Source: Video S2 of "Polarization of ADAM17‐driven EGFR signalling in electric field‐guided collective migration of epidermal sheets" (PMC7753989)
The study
The authors place HaCaT cells (a human keratinocyte line) in an electrotaxis chamber, apply a direct-current electric field of a strength like that found at wounds, film the cells, and test what the sheddase ADAM17 and the receptor EGFR do in their response.

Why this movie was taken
It compares two culture conditions under the same field, with no drug or siRNA named in the labels. Left panel: "Monolayer". Right panel: "Isolated cells". Both are labelled EF 100 mV/mm, with a white arrow running from + (anode, left) to - (cathode, right). Transmitted-light greyscale images with no fluorescent marker; the red and blue marks are overlays added to selected cells, with red lines for their paths. The methods give one image every 5 min for 6 h, but no clock is printed and it is unsure that this movie covers exactly that period. Each panel has a scale bar; its length is not stated for the movie (50 µm in the paper's similar figures).

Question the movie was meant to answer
How do cells in a monolayer and isolated cells each move in the same electric field, in direction, path and speed?

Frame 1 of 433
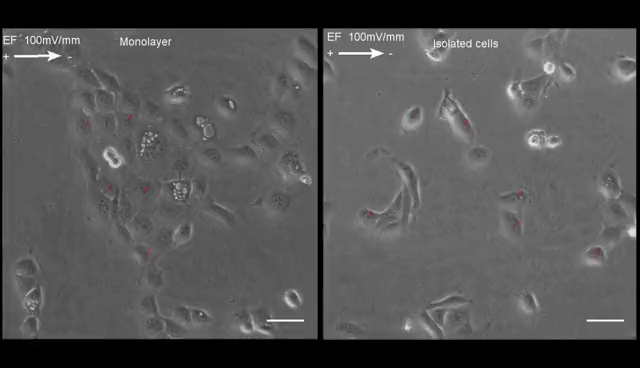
These HaCaT keratinocytes are in a model of the electrical side of wounding. Intact skin pumps ions to hold a voltage across itself; a wound short-circuits it, leaving a lateral field with its cathode at the wound. In other work, keratinocytes polarise in such fields and crawl along them, with EGFR signalling contributing, but the reported direction differs: toward the cathode in one keratinocyte study at 200 mV/mm (PMC7163358), toward the anode for HaCaT cells and HaCaT sheets (PMC11763975, PMC10365154). ADAM17 can feed that receptor by cutting EGFR ligands loose from the cell surface. Neither protein is visible here; the movie asks how contact with neighbours changes the response to one 100 mV/mm field.

At the start, the monolayer cells are flattened and closely apposed, forming a sheet with a free edge facing the anode and gaps toward the cathode. Neighbours probably pull on one another through cadherin junctions. One phase-bright, rounded pair within the sheet is probably finishing division, and a few cells are loaded with vacuoles, perhaps from stress. The sparse cells range from rounded to spindle-shaped and spread, and several still touch in small groups, so "isolated" is relative. Their long axes point in various directions, showing no obvious shared alignment with the field. The tracked cells have only just been marked, so no directional response can be judged yet.

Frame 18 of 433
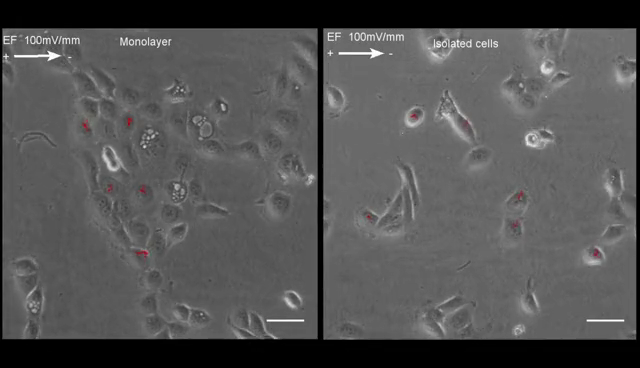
Both populations are reshaping before either shows directed migration. In the monolayer, the tracked cells have shifted by only a fraction of a cell length. The one at the sheet's lower tip has moved slightly toward the anode, and others mainly across the field, so there is no shared cathodal drift yet. Neighbours have largely kept their places, consistent with junctional restraint. The bright pair is still rounded and joined, leaving its probable division unresolved.

The sparse cells change shape more than position: the upper cell of the central tracked pair draws in its anode-facing extension and broadens, while a small cell beside the uppermost cluster stretches toward the cathode. One such extension does not establish a field response.

This could be the lag seen in other electrotaxis work, when membrane receptors and Rac- and PI3K-driven actin protrusion are probably becoming polarised. Ordinary random protrusion would look the same this early.

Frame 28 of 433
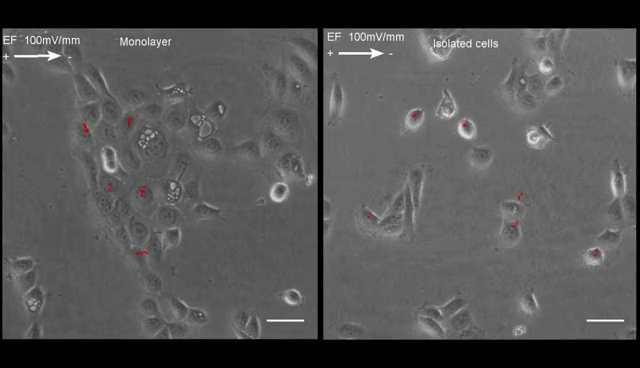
The clearest event is adhesion loss and rounding, not migration. A lone cell on the cathode side of the sheet pulls in its spread margin and becomes a bright sphere, leaving what looks like the tip of its anode-facing extension on the substrate. Among the sparse cells, the spindle-shaped tracked cell also shortens and rounds, separating from its vacuolated neighbour.

Both could be entering mitosis, when focal adhesions disassemble and RhoA-driven myosin stiffens the cortex; with one image every 5 min, this took about 10 min, a plausible pace. No chromosomes or cleavage are visible, so stress or detachment remains possible. Rounding probably suspends a cell's crawling for now.

The upper cell of the central sparse pair has moved off its path, closer to its partner and slightly anodeward. The tracked monolayer cells still only jitter, and their neighbours largely keep their places. Neither population yet shows a shared drift along the field.

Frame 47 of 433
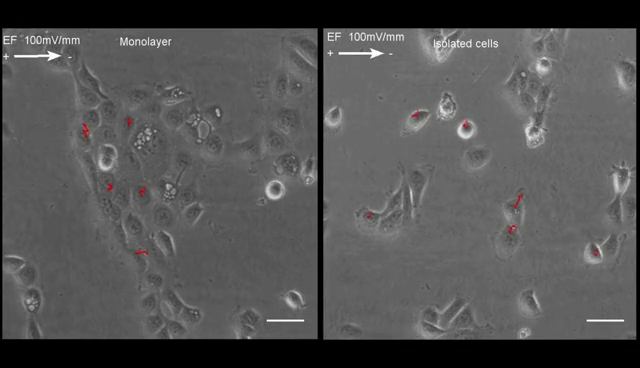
Individual keratinocytes are still remodelling their adhesions, with no common steering toward the cathode. The upper cell of the central sparse pair makes the clearest journey: it continues anodeward and along its partner's axis, drawn out behind into a narrow tail, while the partner spreads a broad, thin lamella on the side away from it. Opposed protrusion and pulling at their contact could drive this as well as any field cue.

Elsewhere a spindle cell on the anode side collapses into a teardrop, mostly within a third of the interval, probably by actomyosin contraction after its end adhesions release. A nearby tracked cell instead re-elongates obliquely, its pointed end toward the cathode, but its position barely changes.

The two newly rounded cells remain spheres without a furrow, so mitosis stays plausible but unproven. In the monolayer, the bright pair becomes more compact without spreading, and a cathode-side edge cell retracts its cathodal extension. The tracked sheet cells still jitter in place.

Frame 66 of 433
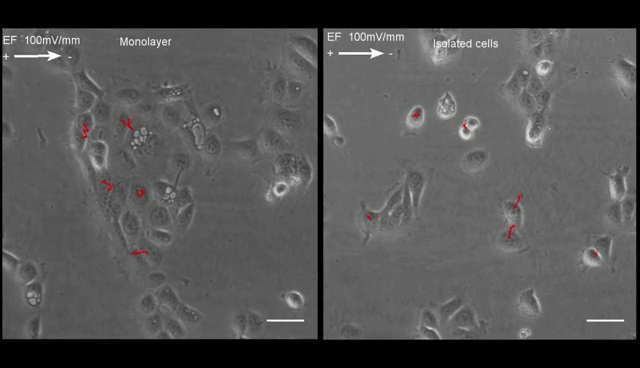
Cell division now explains the two roundings left open earlier: both spheres cleave, so those cells had been rounding for mitosis. The one on the cathode side of the sheet elongates, then resolves into two daughters, and the tracked sparse cell splits at about the same time. With one image every 5 min, rounding to cleavage took roughly 30 min in both, a normal mitotic pace. An actomyosin ring, probably positioned by the spindle through RhoA, would drive the furrow. By the end only one cathode-side daughter stands clear; the other may be overlapped. The sheet's bright pair dims, consistent with daughters re-spreading.

Beside the cathode-side division, a narrow cell spreads a broad lamella with its curved edge toward the cathode, but one case is not a trend. In the central sparse pair, the lower cell's body advances into its lamella, across the field. Tracked sheet cells move only slightly, some anodeward, so neither population yet shows shared migration along the field.

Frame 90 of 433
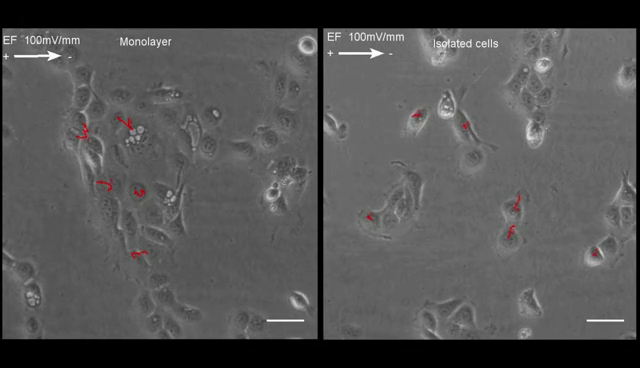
The new keratinocytes are leaving mitosis and rebuilding their adhesions. The sparse tracked cell's daughters stay rounded at first, then flatten and lengthen within about 5–10 min (one image every 5 min), lying side by side along an oblique axis. Their extensions reach out at both ends of the pair, only one of them toward the cathode, so this looks like post-mitotic spreading, probably Rac-driven as cortical tension relaxes and integrins re-engage, more than field steering. A cell near the monolayer panel's cathode-side corner meanwhile rounds into a bright sphere, perhaps entering mitosis.

Cells along the sheet's free edge extend ragged lamellae anodeward into open space. Loss of contact inhibition there could draw them out, and so could the electrical cue. The anode-side sparse cluster likewise broadens, with a curved lamella across the field. In the central pair, the upper cell's journey stalls and it briefly protrudes back along its path, while its partner's lamella shrinks. Tracked cells gain little net distance, some in the sheet edging anodeward; a shared drift is still absent.

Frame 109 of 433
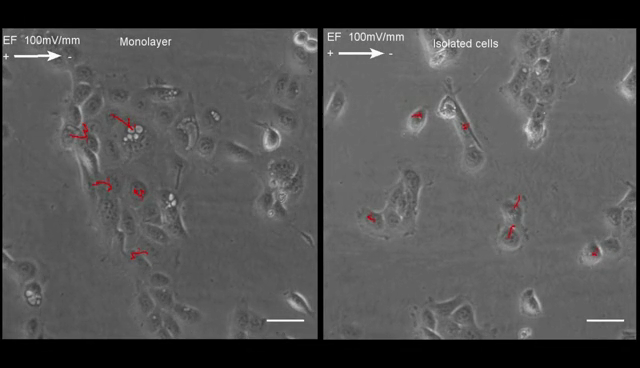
The first hint of shared direction appears in the monolayer, and it is toward the anode. Tracks near the free edge lengthen that way, most clearly in the uppermost edge cell, while their neighbours stay attached. Adhesion at the free edge could be pulling these cells into open space, or the field may be biasing them; the frames cannot separate the two. Sparse tracked cells still gain almost no distance, so there is no directional response to compare.

The sphere in the monolayer panel's cathode-side corner cleaves into two, confirming the mitosis suspected earlier. Nearby, a bright rounded cell, probably a daughter of the earlier division, flattens within about 5 min, one image step. Another cell then abruptly contracts into a bright teardrop, leaving a thin tail toward the anode; it may be entering mitosis or retracting its edges under myosin tension. The anode-side sparse cluster keeps its curved lamella, whose margin goes on ruffling across the field while the cell bodies draw closer, so its protrusion is sustained but carries the cluster nowhere along the field.

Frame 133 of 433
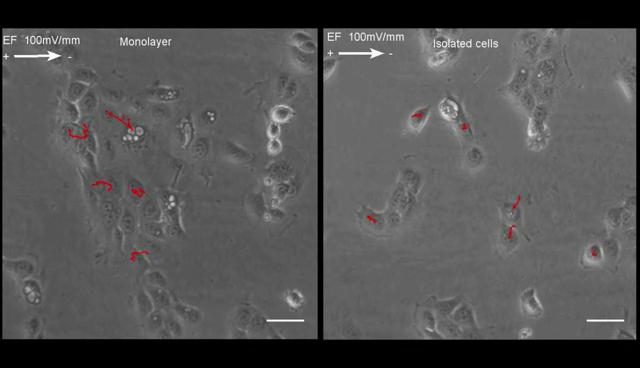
Mitosis, more than migration, dominates this interval. The teardrop cell on the cathode side of the sheet was entering division: it draws in its tail, rounds fully, then cleaves late in the interval. Its daughters separate across the field, an axis probably set by spindle position. At the very end its still-spread neighbour rounds abruptly, and a spindle cell near the cathode-side corner also collapses into a sphere. Both may be entering mitosis, but stress or contraction remains possible.

Tracked cells show no common turn to the cathode. The anodeward hint in the sheet weakens: the uppermost edge cell turns across the field, while only one track behind it clearly extends obliquely anodeward. The tracked sparse cells barely move, but this is not a limit of all isolated cells: an untracked one at the panel's anode-side border crawls nearly a scale-bar length, mostly across the field and slightly anodeward. Its motility machinery therefore works without visible cathodal steering.

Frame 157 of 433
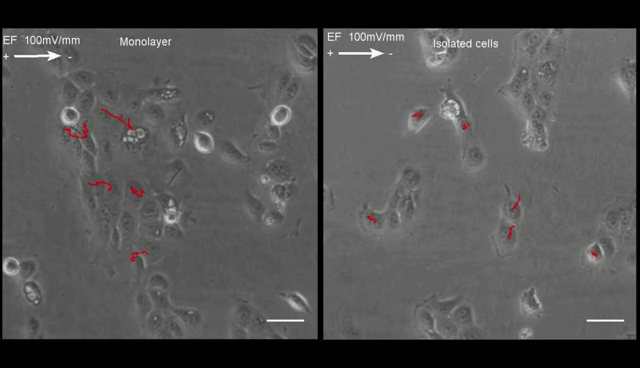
Mitotic rounding continues to outpace migration, and it now reaches the sheet's free edge. One edge cell becomes a bright sphere within 5–10 min (one image every 5 min), and a cell on the sheet's cathode side rounds within a single image step later on. Both are probably entering mitosis as cortical tension rises and adhesions release, but neither shows a furrow; a sphere also appears at the anode-side border. The cathode-side neighbour that had begun rounding becomes a full sphere and stays uncleaved, while the two daughters beside it flatten within about 15–20 min. The cathode-side corner cell re-elongates into a spindle without dividing, so its earlier collapse was probably reversible contraction, not mitosis. A vacuolated sheet cell draws into a compact bright body, which could be stress.

The anodeward hint in the sheet returns weakly: the uppermost edge cell and two others add short anodeward steps. Tracked isolated cells still barely move, although the upper cell of the central pair extends a thin process anodeward. The untracked crawler leaves across the anode-side border.

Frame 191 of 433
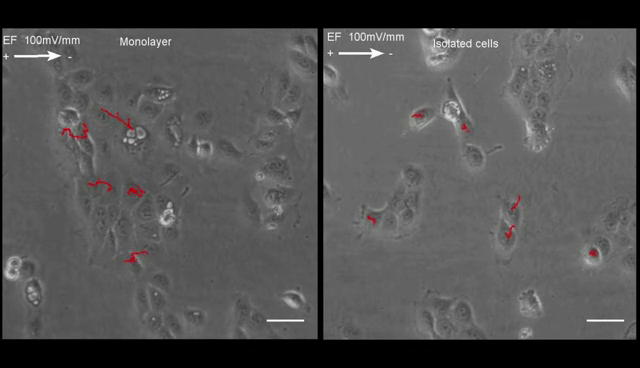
Four cells in the monolayer panel complete division, confirming that the three roundings left open in the last note were mitotic. The cathode-side sphere cleaves first, then the free-edge cell, then the one on the sheet's cathode side, and finally a rounded cell near the anode-side border. The division axes differ, from oblique to roughly across the field, so the field does not visibly impose one spindle orientation.

The third pair blebs as it separates, probably because cytokinetic contraction raises pressure beneath weakly attached polar cortex. The blebs soon smooth over, and daughters at the first three sites lose their bright spherical form within about 15–20 min (one image every 5 min), consistent with renewed adhesion.

The lower-tip sheet cell adds a short anodeward step, keeping that weak bias alive, but other sheet tracks mostly jitter. Tracked isolated cells still gain little distance; the rod beside one is probably drifting debris, not a cathodal protrusion.

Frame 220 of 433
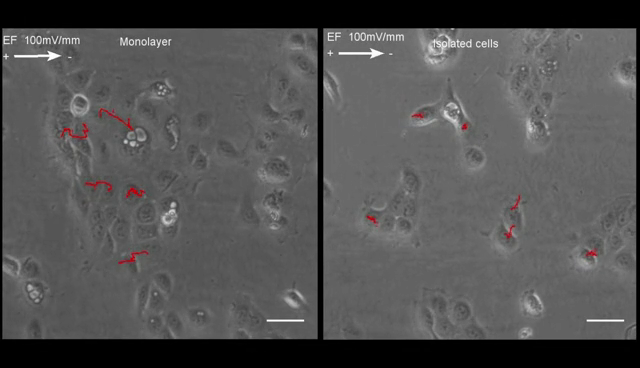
One cell near the sheet's free edge goes into mitosis as others come out of it. It draws into an oval, then becomes a bright sphere within roughly 10–15 min (one image every 5 min). By the end a band crosses it parallel to the field, probably chromosomes aligned on a metaphase plate, which would set the spindle across the field. No furrow has formed. Daughters from the previous divisions on the cathode side and at the anode-side border lose their phase-bright rims and flatten, as expected when cortical tension falls and integrin adhesion returns.

The sheet's weak anodeward bias persists: the lower-tip cell and two others add short anodeward steps, while another only jitters. Open space near the free edge still confounds this as a field effect.

Among isolated cells, one tracked cell elongates to meet its vacuolated neighbour, and another flattens and shuffles slightly anodeward beside its cluster. These cells are remodelling adhesions without sustained migration.

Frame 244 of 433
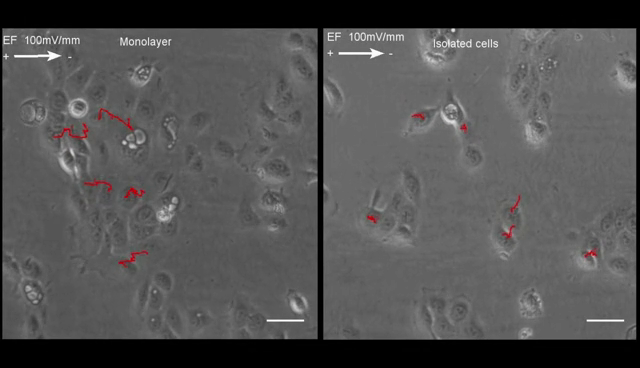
The dividing cell near the sheet's free edge is held at what looks like metaphase. It stays spherical and its probable chromosome plate persists through the whole interval, roughly 25 min with one image every 5 min, turning from parallel to oblique to the field without a furrow. The spindle is probably rotating while the checkpoint waits for complete kinetochore attachment. Just below, another edge cell ruffles, then draws in its anode-facing margin and becomes phase-bright, perhaps entering mitosis or simply retracting under myosin tension.

The fastest mover is a vacuolated, untracked cell at the sheet's margin: it pulls in its anode-side tail and shifts obliquely, anodeward and across the field. Among tracked sheet cells, only the uppermost edge cell adds a clear anodeward step, so the bias is still carried by a few cells. The vacuolated round cell that appears suddenly outside the edge probably drifted in from the medium.

Tracked isolated cells make no net progress. The one that had met its vacuolated neighbour broadens again, which looks like reversible remodelling without sustained steering.

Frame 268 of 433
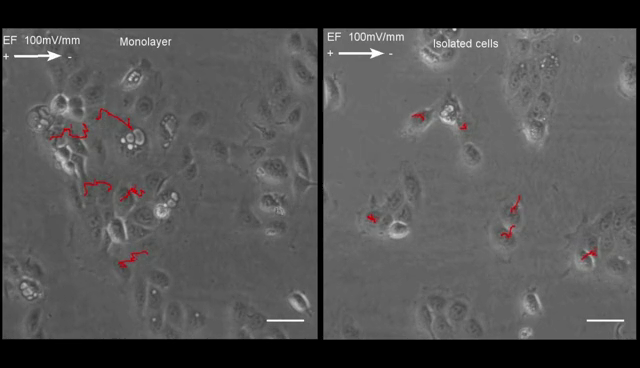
Both mitoses at the sheet's free edge reach cytokinesis, so the second edge cell's brightening was mitotic rounding. The upper cell's long metaphase ends quickly: it elongates across the field, furrows and forms two daughters within roughly 10 min (one image every 5 min), consistent with checkpoint release and anaphase. The cell below rounds fully, briefly shows a probable chromosome plate, then cleaves at a slightly oblique angle across the field. The free edge runs roughly the same way, so edge geometry could orient these spindles as well as the field.

The upper daughters soon lose brightness and begin flattening, while their anode-side neighbour rounds. Late on, a lower sheet cell and a member of the isolated anode-side cluster round within minutes; all three may be entering mitosis.

Migration stays weak. The uppermost edge cell gains a small anodeward step, two other sheet tracks turn across the field or obliquely anodeward, and tracked isolated cells barely move. Neither population shows sustained directional migration in this interval.

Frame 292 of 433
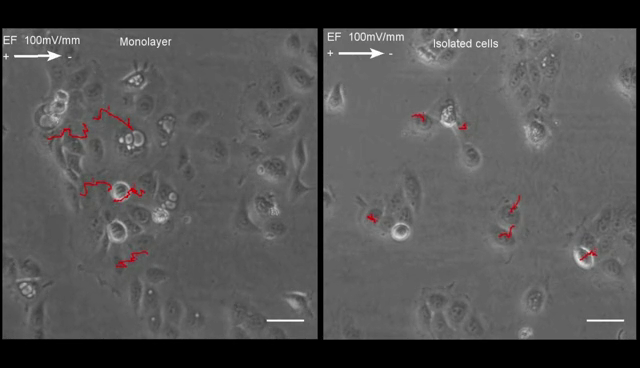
The free-edge division continues: the anode-side neighbour that had begun rounding stays spherical with a probable chromosome plate, then becomes two-lobed at the end, splitting roughly across the field. This confirms one of the three suspected mitoses. The other two, the lower sheet cell and the cell in the anode-side isolated cluster, stay rounded; the sheet cell also shows a probable plate, but neither has a furrow.

Mitotic rounding now appears to reach tracked cells. One in the sheet draws up into a sphere within about 10 min (one image every 5 min), and one in the cathode-side isolated cluster brightens and rounds within a single image step. Loss of adhesion probably interrupts their crawling, so short tracks there need not mean field insensitivity. Earlier edge daughters meanwhile flatten, rebuilding adhesion.

Three sheet tracks add small anodeward steps, keeping the weak bias alive; the other isolated tracked cells barely move. An untracked spindle at the isolated panel's anode-side border contracts into a teardrop, again without directed movement.

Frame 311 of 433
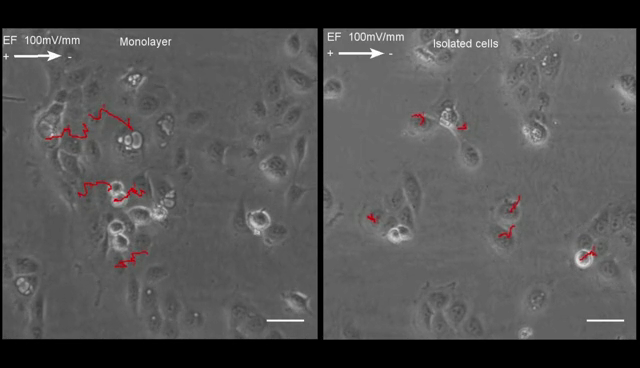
Three more keratinocytes reach cytokinesis, confirming the mitoses left open in the last note. The tracked sheet cell loses its visible plate and then cleaves, so its earlier rounding was mitotic and its short track partly reflects lost adhesion. The lower sheet cell keeps its probable plate longer, then indents and separates into two daughters within about 10 min (one image every 5 min). Both sheet cells split roughly across the field, but the cell in the isolated anode-side cluster splits nearly along it, which weakens the idea that the field sets division axes.

The free-edge daughters flatten against each other, probably rebuilding integrin and cadherin adhesions. A vacuolated cell on the cathode side of the sheet becomes a sphere, and another near the dividing cells brightens; mitosis or stress could explain either. The tracked cell in the cathode-side isolated cluster stays rounded without a furrow.

Sheet tracks near the free edge again gain only small anodeward steps, while isolated tracks barely lengthen.

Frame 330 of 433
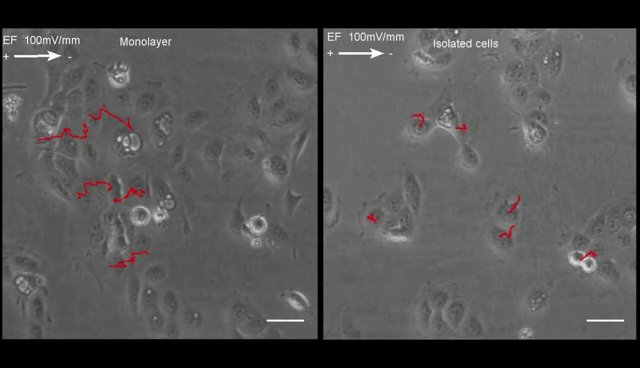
Four divisions now run to completion or into recovery. The tracked cell in the isolated cathode-side cluster, left rounded in the last note, cleaves within a single 5-min image step, obliquely to the field, so its stalled track partly reflects mitotic detachment. Of the three pairs already divided, the two in the sheet flatten and lose their bright rims, while the one in the anode-side isolated cluster flattens but keeps one bright, probably still thick margin; cortical tension is probably falling as integrins re-engage. The sheet cell that had begun brightening becomes a sphere, so mitosis looks likelier, while the cathode-side vacuolated sphere stays uncleaved.

The uppermost edge cell and the lower-tip cell again step anodeward, so the sheet's bias persists in a few cells. Above the sheet, a vacuolated cell drifts anodeward and then abruptly rounds and jumps that way, which looks more like adhesion release than crawling. An untracked isolated cell elongates and leaves across the anode-side border, so anodeward movement is not confined to the sheet. Isolated tracks otherwise barely lengthen.

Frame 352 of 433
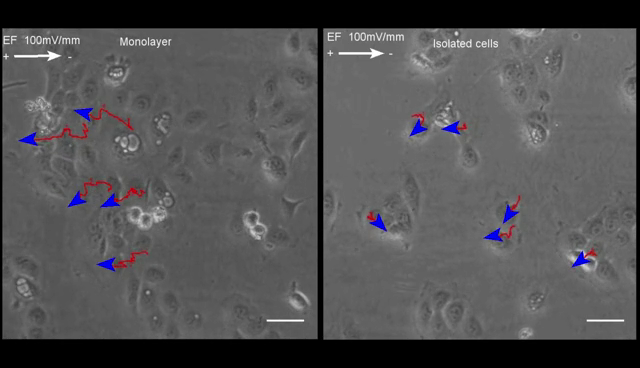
The finished tracks now show the main difference: sheet cells have moved farther, and more consistently, toward the anode than isolated cells. All five sheet cells end anodeward, straight or obliquely, with net shifts of about 0.9–1.4 scale bars. Isolated cells net only about 0.15–0.55 bar: four of six end anodeward, one has moved mainly across the field, and one in the anode-side cluster, which hardly left its start, points obliquely cathodeward. Anodal steering fits other HaCaT work (PMC11763975, PMC10365154). In the companion no-field monolayer movie, tracks stay short and point in all directions, so random crawling does not explain the sheet's drift. Junctions may pool noisy directional cues across neighbours, but open space at the free edge could still help draw the sheet.

The two unresolved sheet-panel spheres cleave, the cathode-side one first becoming irregular, so both were mitotic. One of the isolated cathode-side daughters begins flattening. A granular clump moves cathodeward onto an edge cell, probably drifting remains rather than crawling.

The cells stop changing just before the direction overlays appear: about 73 images have been shown, so at one per 5 min filming ends here, at about 6 h.

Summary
HaCaT keratinocytes crawl by protruding, gripping and releasing the substrate, while junctions couple neighbours. A field can bias these steps, in other work through EGFR, p38 and Akt signalling toward the anode in HaCaT cells (PMC11763975), but none of those molecules is visible here. Early on (to frame 66), both populations mainly remodelled adhesions. Anodeward steps first hinted at direction in the sheet by frame 109, were patchy through frame 268, and gave a clear net anodeward shift by frame 352. Isolated cells changed shape and mostly shuffled, ending with small, largely anodeward displacements. Divisions recurred in both panels, about 14 in the monolayer panel and three among the sparse cells, temporarily interrupting crawling by rounding cells and loosening adhesion; daughters then flattened.

The picture changes only every fifth frame or so, about 73 images in all, and is held still after frame 345. At one image per 5 min that is 6 h, so frames 109, 268 and 345 are about 1.9, 4.7 and 6 h, and no event is timed better than 5 min.

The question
In direction, all five tracked sheet cells end toward the anode; four of six isolated cells do too, one moves mainly across the field and one barely leaves its start, turning obliquely cathodeward. In path, sheet cells zigzag but accumulate anodeward distance, whereas isolated tracks stay short or turn. In net speed, sheet cells cover roughly 0.9–1.4 scale bars and isolated cells about 0.15–0.55, so the sheet is nearly three times faster on average. If bars are 50 µm, that is roughly 7–12 versus 1–5 µm/h. Compare frames 157, 268 and 352. Other work likewise finds HaCaT sheets going to the anode, without direction when no field is applied, and sheets responding better than isolated cells (PMC10365154); the companion no-field monolayer also shows short tracks in all directions. Few cells, touching "isolated" cells, mitoses and open space toward the anode still limit how the difference is explained.

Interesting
First, anodeward movement extends behind the free edge: two tracked interior cells and four untracked vacuolated ones shift that way, the latter by about 0.3–1.6 bars (frames 1–345). This could mean field cues spread through junctions or through shed ligands such as HB-EGF, which other work implicates (PMC10365154), or that edge cells pull followers. I am sure of the movement, unsure of its cause. Reversing the field, a no-field sheet with the same free edge, and E-cadherin blockade with traction mapping would separate these.

Second, division axes vary, from across the field to nearly along it (frames 164–323). At this strength, cell shape or edge geometry may outweigh electrical spindle cues. I am fairly sure of the variation, but numbers are small. Label chromosomes and compare axes with interphase shape, with and without field.

Third, heavily vacuolated cells persist for hours, and those in the sheet move with it while one beside the sparse cells stays put. They could be stressed but viable, perhaps with swollen macropinosomes or lysosomes. I am confident they persist, not what they are. Dextran uptake, LAMP1 and viability dyes, with and without field, would test this.

